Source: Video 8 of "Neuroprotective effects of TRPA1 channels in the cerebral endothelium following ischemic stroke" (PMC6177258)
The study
The authors ask whether TRPA1, a calcium-permeable channel in the endothelium of mouse cerebral arteries, responds to low oxygen and oxidant products, and whether this matters for artery diameter and stroke damage.

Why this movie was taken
It belongs to a set on one field of view: Video 7 (untreated), this one with 4-HNE (1 µM, a lipid peroxidation product known from earlier work as a TRPA1 agonist) in the bath, and Video 9 (4-HNE plus a TRPA1 blocker). A cerebral artery from a Tek:Gcamp6f mouse was cut open and pinned flat, endothelium facing up. Only endothelial cells express the calcium sensor GCaMP6f (greyscale, brighter when calcium rises). No EGTA-AM or CPA was used, so calcium release from internal stores is possible. Single panel, epifluorescence, 60x objective; 1000 frames, printed clock 00:00 to 00:29, read as min:s. No scale bar; the methods give 512 × 512 pixels at 0.27 µm, about 138 µm across. 4-HNE is presumably present throughout; no addition is marked.

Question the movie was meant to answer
What do calcium signals in these endothelial cells look like with 4-HNE present: where, how often, how large and how long?

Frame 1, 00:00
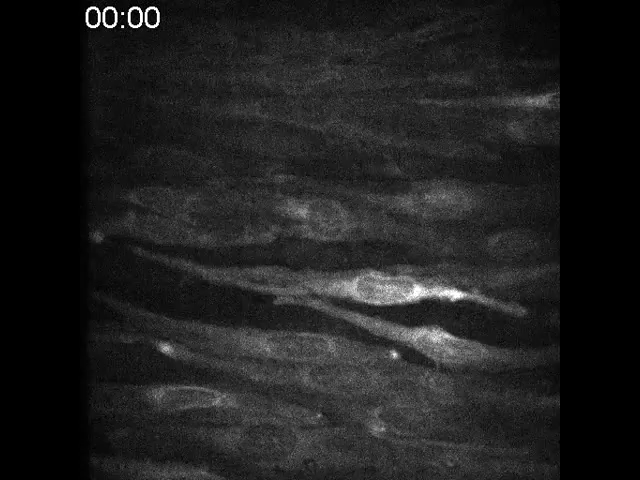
This is the living inner lining of a mouse cerebral artery: a sheet of thin endothelial cells stretched along one common axis, which in intact arteries follows blood flow. Their oval nuclei stand out because GCaMP6f signal is weaker there than in the surrounding cytoplasm. In endothelium generally, calcium entering through TRP channels acts locally, opening calcium-activated potassium channels; the resulting hyperpolarization spreads to smooth muscle and relaxes it. TRPA1 can start this chain, since 4-HNE reacts with cysteines on its cytosolic side and favours opening. Because the stores are intact and calcium is unbuffered, a small influx could also be amplified by IP3 receptors, so a signal here need not be pure channel entry.

At this instant most cells have low, even GCaMP6f signal, consistent with resting calcium. Two spindle-shaped cells are brighter, one especially around its nucleus and into one tapering arm, and they border signal-free gaps. They may hold higher calcium, but more sensor, greater thickness, or partial retraction after dissection could look the same. A few compact bright spots sit in or beside dimmer cells; they could be local calcium events or fixed, sensor-rich structures. Only their change over time will tell.

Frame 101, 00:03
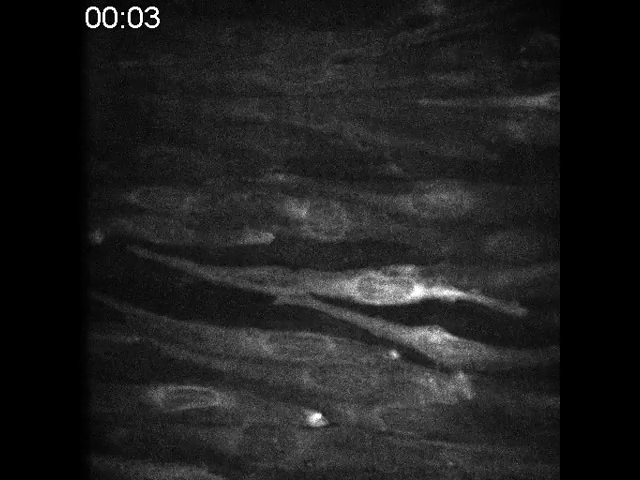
The endothelial cells are firing brief, local calcium events at scattered sites, while most of each cell stays near rest. One compact spot from the start is gone within about half a second, whereas the one beside the gap never flashes and is probably a fixed, sensor-rich structure. A margin above the gap flares along roughly 16 µm and does so again about 1 s later; a second margin site, at the edge of the large gap, fires three times, as expected if channels are clustered in place. A spot that was barely visible now flares strongly at a tapered cell end.

Below the second spindle cell, a bright core with a diffuse halo fires twice, and is followed by activity slightly displaced from it. That shift suggests IP3-receptor release recruiting neighbouring sites, though separate influx sites remain possible. No wave crosses a whole cell. Both spindle cell bodies stay steady, favouring thickness or sensor content over a transient, but the first cell's arm is briefly brighter near its base at the start and the second cell's arm flashes once. Attribution to 4-HNE or TRPA1 needs comparison recordings.

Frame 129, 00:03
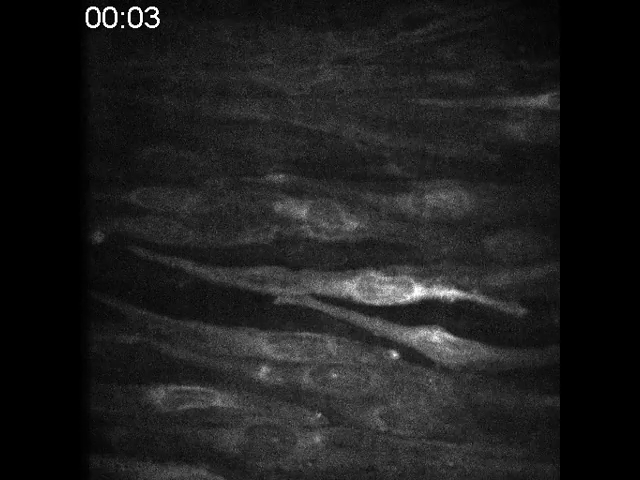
The endothelial cells keep calcium signals local, and each site resets in well under a second. The strong flare near the tapered end of a lower cell loses its bright core as signal spreads several micrometres back into the cell, then fades, leaving one small persistent spot. Its sharp edge on the other side is probably the cell border, where little calcium crosses. A falling peak with a widening footprint fits a brief source followed by diffusion and pumping, though IP3-receptor recruitment could help it spread; GCaMP6f kinetics also prolong the apparent decay.

The activity below the second spindle cell dies away. That spindle cell's thin arm then lights at two separate spots, one at the tip and one about 13 µm along; within roughly 0.1 s the stretch between them is bright too, and all of it fades within about 0.3 s, while the cell body hardly changes. Two sites opening almost together along one arm are more likely than diffusion from a single source. By the end, new events appear beside the nucleus of a cell above the gap and at several sites below it. One spot overlies a nucleus, but epifluorescence cannot separate nuclear calcium from cytoplasm above or below.

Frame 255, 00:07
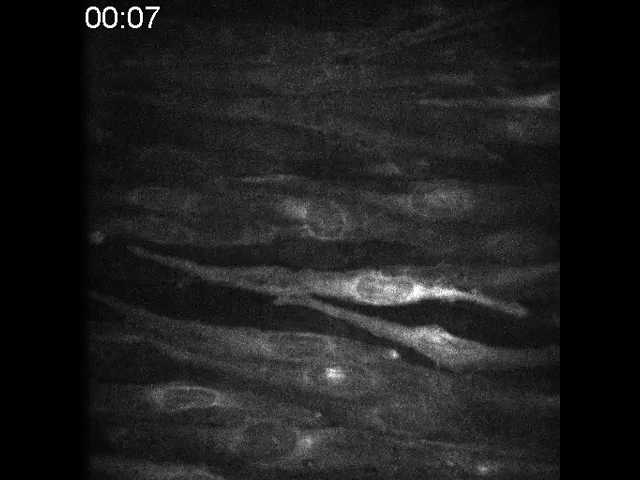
The endothelial cells keep firing from a set of fixed sites, and one event now fills much of a cell's end. At the nuclear pole of a lower cell, calcium spreads within about 0.3 s over roughly 17 µm, stays clear of the nucleus and fades in well under a second; weaker flashes return there, the last as the interval closes. No wave goes on through that cell.

In the cell below the second spindle cell, an early spot grows to a patch of similar length and fades; then calcium rises at one pole of its nucleus and along its margin. A much stronger flare follows over the nucleus, where a small spot had appeared earlier. The same site giving unequal events suggests a stationary channel cluster that opens to varying degrees. Perinuclear sites would suit IP3 receptors, since ER surrounds the nucleus, but plasma-membrane influx above or below it remains possible.

Above the gap, two margin sites flash, and a distant cell flares over more than 10 µm. A round signal about 10 µm wide near the lower edge appears abruptly and fades almost in place within about 0.4 s, as a calcium event would and a drifting cell would not. The second spindle cell's arm flares to about twice its resting signal; both cell bodies stay steady.

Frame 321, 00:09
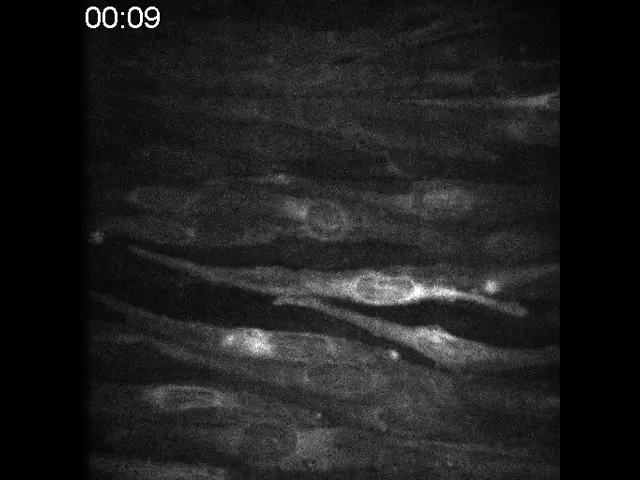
The endothelial cells mostly keep firing brief local events, but one now builds a longer signal. The nuclear flare noted last is gone within about 0.3 s. Its neighbour bordering the large gap later brightens at one nuclear pole, dips slightly, and rises to a stronger, uneven patch over 10 µm long, all within about a second. Repeated rises before full recovery suggest several nearby release or entry sites firing in succession; this would suit IP3 receptors recruiting one another in perinuclear ER, although clustered influx channels could do the same.

The patch stops sharply at the nucleus and does not become a whole-cell wave. Because GCaMP6f is dim in nuclei, this edge need not mean nuclear calcium stayed low. In a lower cell, the compact signal at a nuclear pole fades, and about 1.7 s later the pole fires again, more strongly: a bright core that within about 0.2 s flattens into a weak, broad haze, as expected when a short-lived source closes and its calcium spreads. Below the second spindle cell, the earlier site fires once more as a bright core with a halo. Elsewhere, single spots flash and fade within about 0.3–0.6 s, and a new one appears beside the first spindle cell's arm.

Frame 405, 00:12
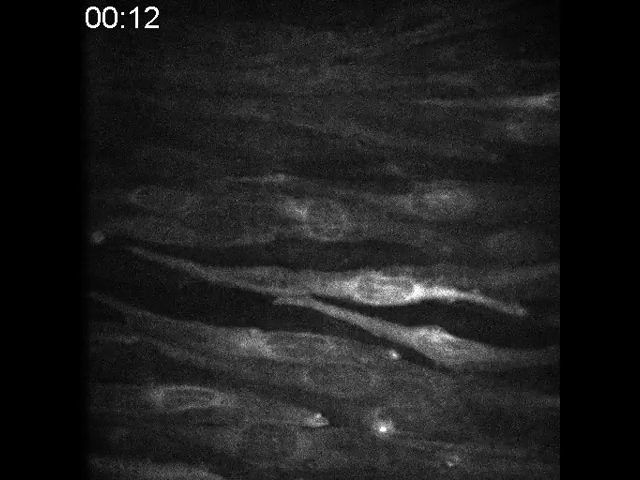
The endothelial cells reuse the same sites, with each event collapsing before it can become a wave. The patch at the nuclear pole of the cell bordering the gap is mostly gone within about 0.4 s, so its stepwise build-up did not recruit the rest of the cell. About 2 s after the previous peak, the same pole flares again, to nearly three times its resting signal and its strongest so far, and largely fades within another 0.4 s. Quick recovery at a fixed site fits IP3 receptors on perinuclear ER, but clustered influx channels could also reopen there.

The second spindle cell's arm then surges to about 2.5 times rest: a compact rise in mid-arm lengthens to about 14 µm within roughly 0.2 s and fades, while the cell body stays steady. The tapered end of the lower cell fires, persists for over half a second, fades, then weakly brightens once more. Its signal again stops at the tip while extending back into the cell, supporting a cell border there. A margin above the gap flashes twice, about 0.7 s apart. In a neighbouring cell, a new event ends the interval as a bright core with a halo about 6 µm wide, as expected for calcium leaving a small source.

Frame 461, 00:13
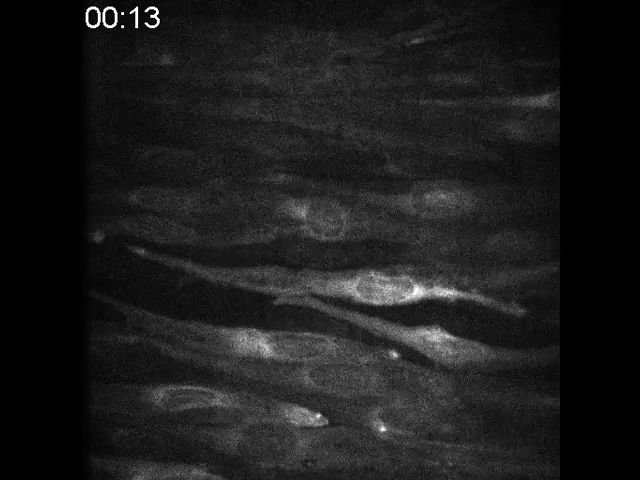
The endothelial cells keep re-firing established sites while quiet cells contribute new ones. The nuclear pole bordering the gap flares to a bright core, mostly recovers within about half a second, then rises again, peaking about 1.2 s after that flare as a broader, less peaked patch. One pole can thus produce both compact and diffuse events, probably because different numbers of nearby IP3 receptors or entry channels open. The tapered end of the lower cell peaks at nearly the same two moments; two matches could be chance, so they do not show coupling between the cells.

The haloed event noted last collapses within about 0.3 s, and its small core reappears by the end, supporting a fixed source. Above the gap, a cell flares intensely at the nuclear pole opposite its steadier bright patch, then recovers within about 0.3 s. The spindle cells brighten only at their thin arm tips, one after the other. Distant cells in the upper sheet also show faint spots, so activity is widespread but remains local.

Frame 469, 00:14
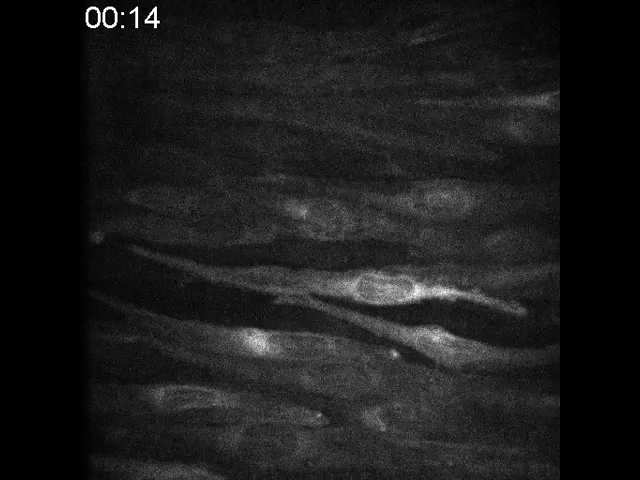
The nuclear pole of the cell bordering the gap fires again before it has recovered: within about a quarter second, its broad patch gives way to a smaller, brighter core. Diffusion from a spent source would do the opposite, so channels there have probably reopened on top of calcium that was still raised. In other cells, modest cytosolic calcium sensitises IP3 receptors, which would favour such a second burst, although renewed influx through clustered channels would look the same.

Meanwhile the tapered end of the lower cell fades to its small persistent spot, and its neighbour loses the bright core and keeps only a weak, diffuse remnant, as expected when a source closes and calcium is diluted and pumped away. The tapered end falls while the nuclear pole rises, which weakens the earlier hint that the two are coupled. The thin arm tip of the first spindle cell also recovers. Both spindle cell bodies dim by several percent together with the whole field, which points to a focus shift rather than falling calcium; the pole brightens against that trend.

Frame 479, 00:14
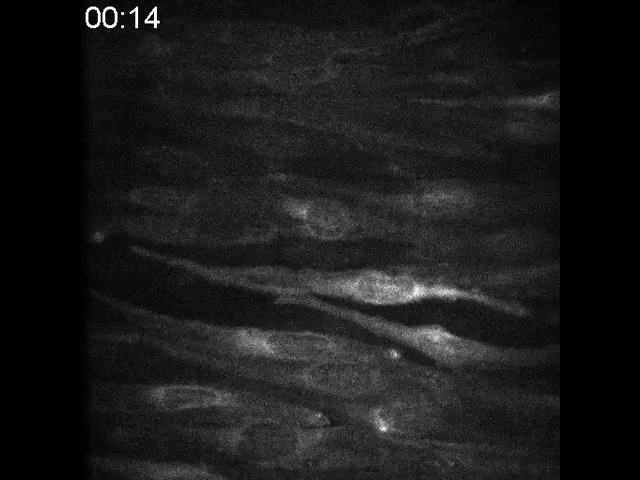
The nuclear pole of the cell bordering the gap now follows the sequence expected of a spent source: its bright core first broadens into a patch toward the cell's far end, then fades to a weak remnant within roughly a quarter second. The second burst therefore did not recruit the rest of the cell.

Its neighbour fires a much briefer event, a compact spot beside the nucleus that loses about half its rise in 60 ms and most of it in 120 ms, leaving a faint haze. GCaMP6f itself loses half its signal in roughly 65 ms at body temperature in solution (from PMC5138832), so the source probably closed almost at once and calcium fell at least as fast as the sensor could report. Its nucleus then stands out, which could mean slightly raised perinuclear calcium, but nuclear outlines also change in other cells, suggesting a small focus shift.

The site with the weak remnant then re-fires as a bright core at its earlier position, supporting a fixed channel cluster. The tapered end rises only slightly, and the spindle cells show no clear event.

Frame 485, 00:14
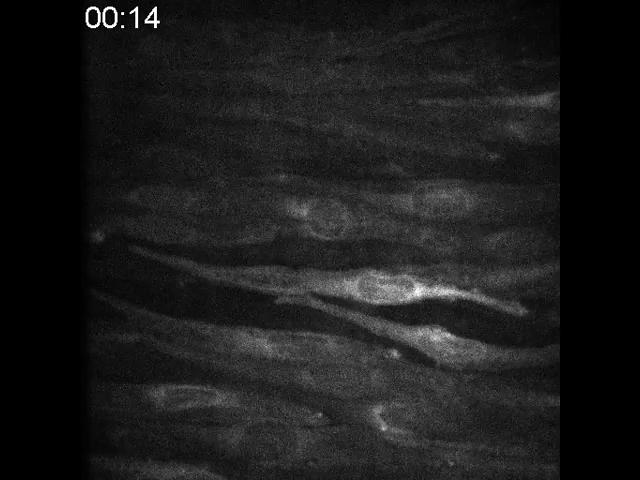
The re-fired site in the neighbouring cell now looks like a curved band of calcium along one end of the nucleus rather than a single point. Its core dims, then within about 0.1 s the band brightens along its length, including the end away from the core, before losing roughly a third to a half of its rise in the next 60 ms and leaving an arc with a faint tail along the cell. Because the far end brightens while the core is no stronger than before, simple diffusion from that core is less likely. Several sites probably open in turn, as IP3 receptors in perinuclear ER would allow, though plasma-membrane channels above or below the nucleus remain possible. The source is thus better described as a short row of sites than as one fixed cluster.

The nuclear pole bordering the gap keeps fading toward rest, and a small spot flashes faintly beyond the active cell. Nuclear outlines sharpen in several cells together, including the first spindle cell, so a focus shift probably makes the arc look crisper.

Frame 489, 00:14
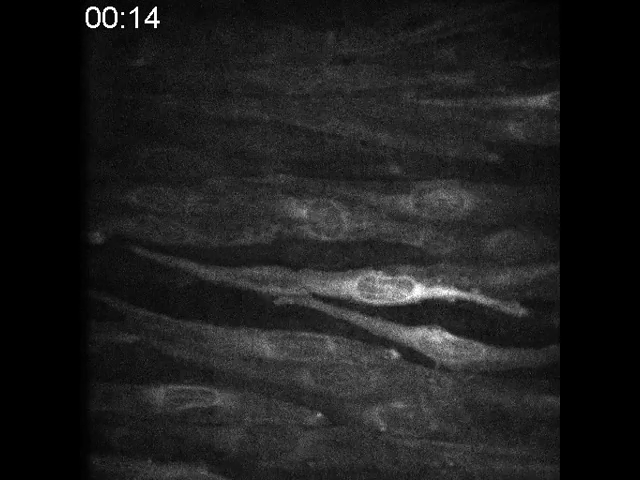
The neighbouring cell's perinuclear event ends here, with no wave following it. Its curved band loses more than half of its remaining bright core within about 60 ms, and only a thin, faint arc is left at that end of the nucleus by the close. This decline is about as fast as GCaMP6f can release calcium, so the sites have probably closed and free calcium is already low or diluted while the sensor catches up. The speed alone does not show whether diffusion, pumping or buffering removed it.

A weak streak appears along the nucleus's side as the band fades. It could be calcium spreading around the nucleus or a weak further opening, but nuclear rims also sharpen in quiet cells, so a focus change may have revealed it.

The nuclear pole bordering the gap sinks to nearly the level of the cytoplasm around it, completing its slower recovery. The tapered end keeps its small spot, and the spindle cells show no event.

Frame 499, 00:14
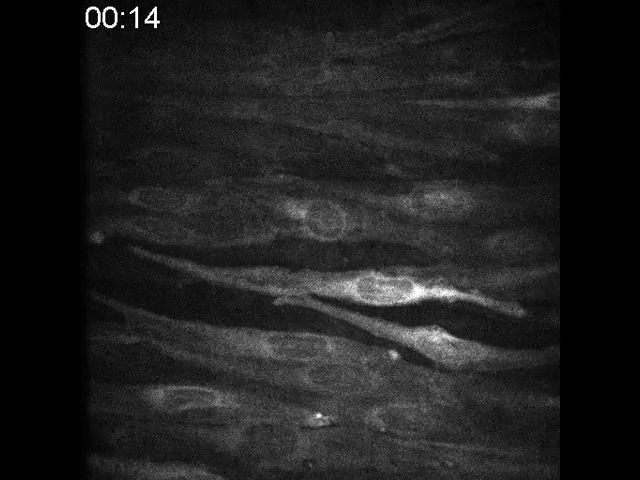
The tapered end of the lower cell fires again, while the two recently active cells near it stay quiet. Its small persistent spot first strengthens slightly, then within roughly 0.1 s becomes a bright core with a dimmer patch several micrometres long, stretched along the cell. Both last to the end of the interval. A core that stays bright inside a widening patch suggests calcium is still entering or being released there, rather than only diffusing from a closed source. TRPA1 influx, IP3-receptor release or a mixture of the two would fit.

The nuclear pole bordering the gap stays near rest, and the neighbouring cell's arc remains faint, its last small spot fading. The tapered end can therefore fire without a matching event in either cell, which further weakens the earlier hint of coupling. Both spindle cell bodies and most quiet cytoplasm brighten together by about 10%, and nuclear outlines change in several quiet cells. A rise shared by the whole field is probably a focus shift, not calcium; the tapered end's rise is far larger.

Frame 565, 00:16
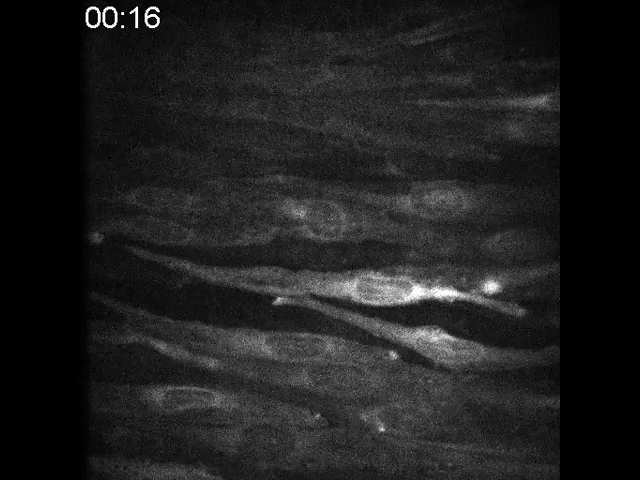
The endothelial cells shift activity to new sites, and one process now carries calcium well beyond a point event. Below the gap, a thin process brightens at one end over less than 5 µm, and within about 0.2–0.3 s is lit along roughly 20 µm. A second bright point appears about 9 µm along after only 60 ms, so entry or release sites along it probably opened in succession, a short wave at most. A distant cell in the upper sheet also flares at one spot, then lengthwise, and fades.

The nuclear pole bordering the gap, quiet for over a second, rises again more weakly than before and recovers. The first spindle cell fires where its arm leaves the cell body and largely recovers within about 0.3 s, so its signalling is not limited to the arm tip. A faint spot then appears at the gap's edge above that cell, followed by a bright haloed one beside its arm, near an earlier site. These are probably separate events, though a drifting object is possible.

The tapered end fades, briefly re-fires and fades again. The cell facing it fires as it falls quiet, giving no sign of coupling.

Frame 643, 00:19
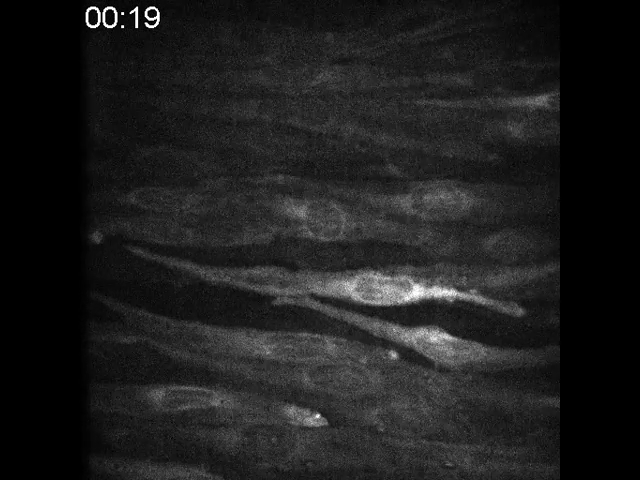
The tapered end of the lower cell acts as a repeating calcium source, firing three times here. After a quiet start it fires, fires again about 0.5 s later before it has fully recovered, resets to its small persistent spot, then fires once more about a second after that. The last patch reaches about 12 µm back into the cell, a distance its earlier bursts also reached, and it does so as the core is already dimming. That order fits calcium spreading from a source at the tip; TRPA1 influx, IP3-receptor release or both would supply it.

Elsewhere, the thin process largely recovers within about 0.4 s. The haloed spot beside the first spindle cell's arm is gone in about 0.2 s, and smaller spots flash around it over the next second. Their repeated, stationary appearance in one neighbourhood favours calcium events in a cell there over a drifting object. The cell facing the tapered end gives one bright haloed flash at the start. Cells above the gap flash at single spots and at a margin; a distant cell later fires one intense spot. Both spindle cell bodies stay steady.

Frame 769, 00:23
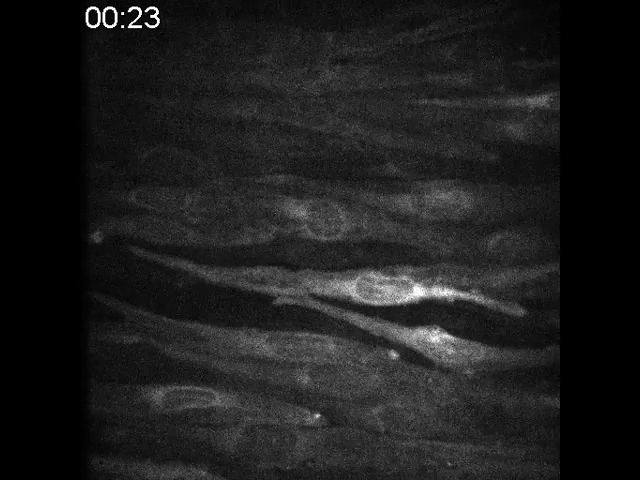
The endothelial cells keep passing activity among scattered sites, each event gone in about half a second or less. The tapered end of the lower cell falls back to its small persistent spot, stays near rest, then fires again about 2.2 s after its last peak. The new burst is about as bright as the last and lasts roughly half a second with a late shoulder; a much smaller one follows about a second later. Unequal bursts at uneven gaps look more like chance opening than a regular pacemaker.

Between these bursts the cell facing the tip fires strongly, first as a haloed event at its nuclear rim reaching about three times rest and then, about 0.3 s later, as a compact spot nearer the tip. Both come while the tip is near rest, again arguing against coupling. The second spindle cell's arm tip flares to over twice rest, though its body shows no clear event, and the haloed spot beside the first spindle cell's arm fires again in place. A thin process below the gap, distant cells (one lengthwise) and a margin above the gap also flare in turn. A faint rise ends the interval at a nuclear pole below the gap.

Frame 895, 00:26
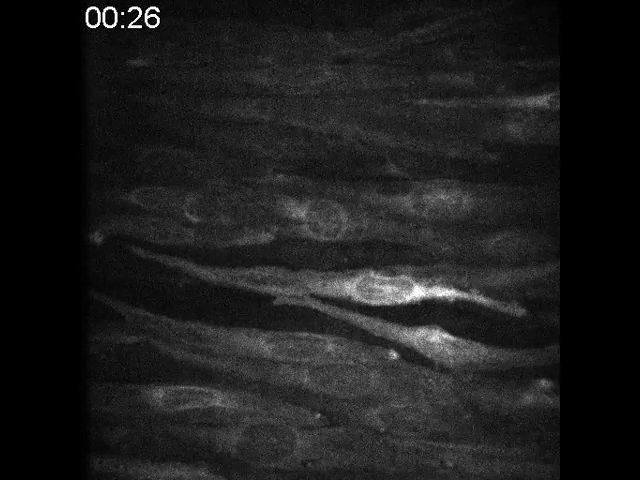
Both spindle cells now signal strongly in their arms. In the first, calcium surges over roughly 10 µm where the arm leaves the nucleus-bearing part, and does so three times in under 2 s; between surges it falls only to about a third of its rise, and it recovers fully after the last. The cell fired near this spot earlier, so the arm base probably holds a recurrent cluster of channels, and calcium still raised from one surge may favour the next. Its narrow cytoplasm may also exaggerate local rises, and its steady brightness still probably reflects sensor content or thickness. In the second, the mid-arm flares to over twice rest near the end and fades within about 0.3 s, without reaching the body.

The tapered end of the lower cell fires twice strongly, about 1.6 s apart, then once weakly, and falls quiet. Above the gap, one nuclear pole shows a short bright streak and, about 3 s later, a longer, fainter arc at the same place. This suits IP3-receptor release from perinuclear ER, although overlying influx is possible. Below the second spindle cell a patch over 15 µm long flares and fades, and below the gap a bright haloed spot and several smaller spots flash. No wave crosses a whole cell.

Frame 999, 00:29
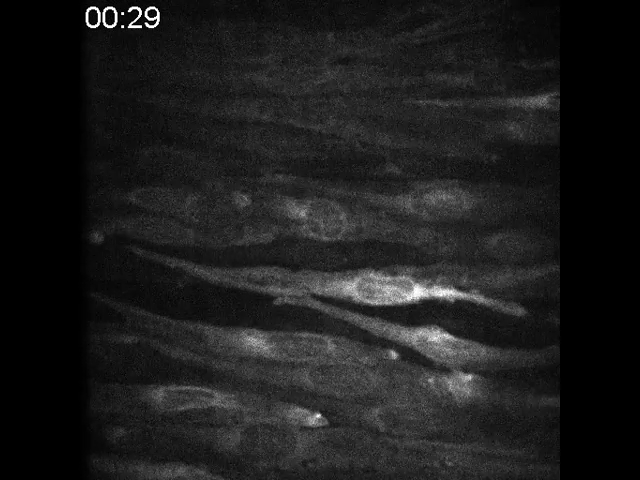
The endothelial cells end the recording still firing from long-used sites, so 29 s of activity has not obviously exhausted the channels or calcium supply. The nuclear pole bordering the gap flares strongly, drops to a weak remnant about half a second later, then rises again more weakly. A small spot lights beside that flare in the adjoining cell; one coincidence cannot show that calcium or IP3 crossed between them.

The tapered end fires about 0.8 s before that pole peaks and is at rest while it does. It then bursts again, falls by about a third to a half of its rise, and re-brightens at its core within about 0.4 s, so channels there reopened on calcium that was still raised. Below the second spindle cell, a compact flash resets, and about 2.5 s later nearby cytoplasm brightens over more than 10 µm, probably from several sites. The second spindle cell's arm tip and the haloed site beside the first one's arm each flash once more.

No whole-cell wave was seen throughout, and the spindle cell bodies stayed steady. TRPA1 influx, with or without IP3-receptor amplification, fits these signals, but this movie alone shows neither that 4-HNE causes them nor that they need TRPA1.

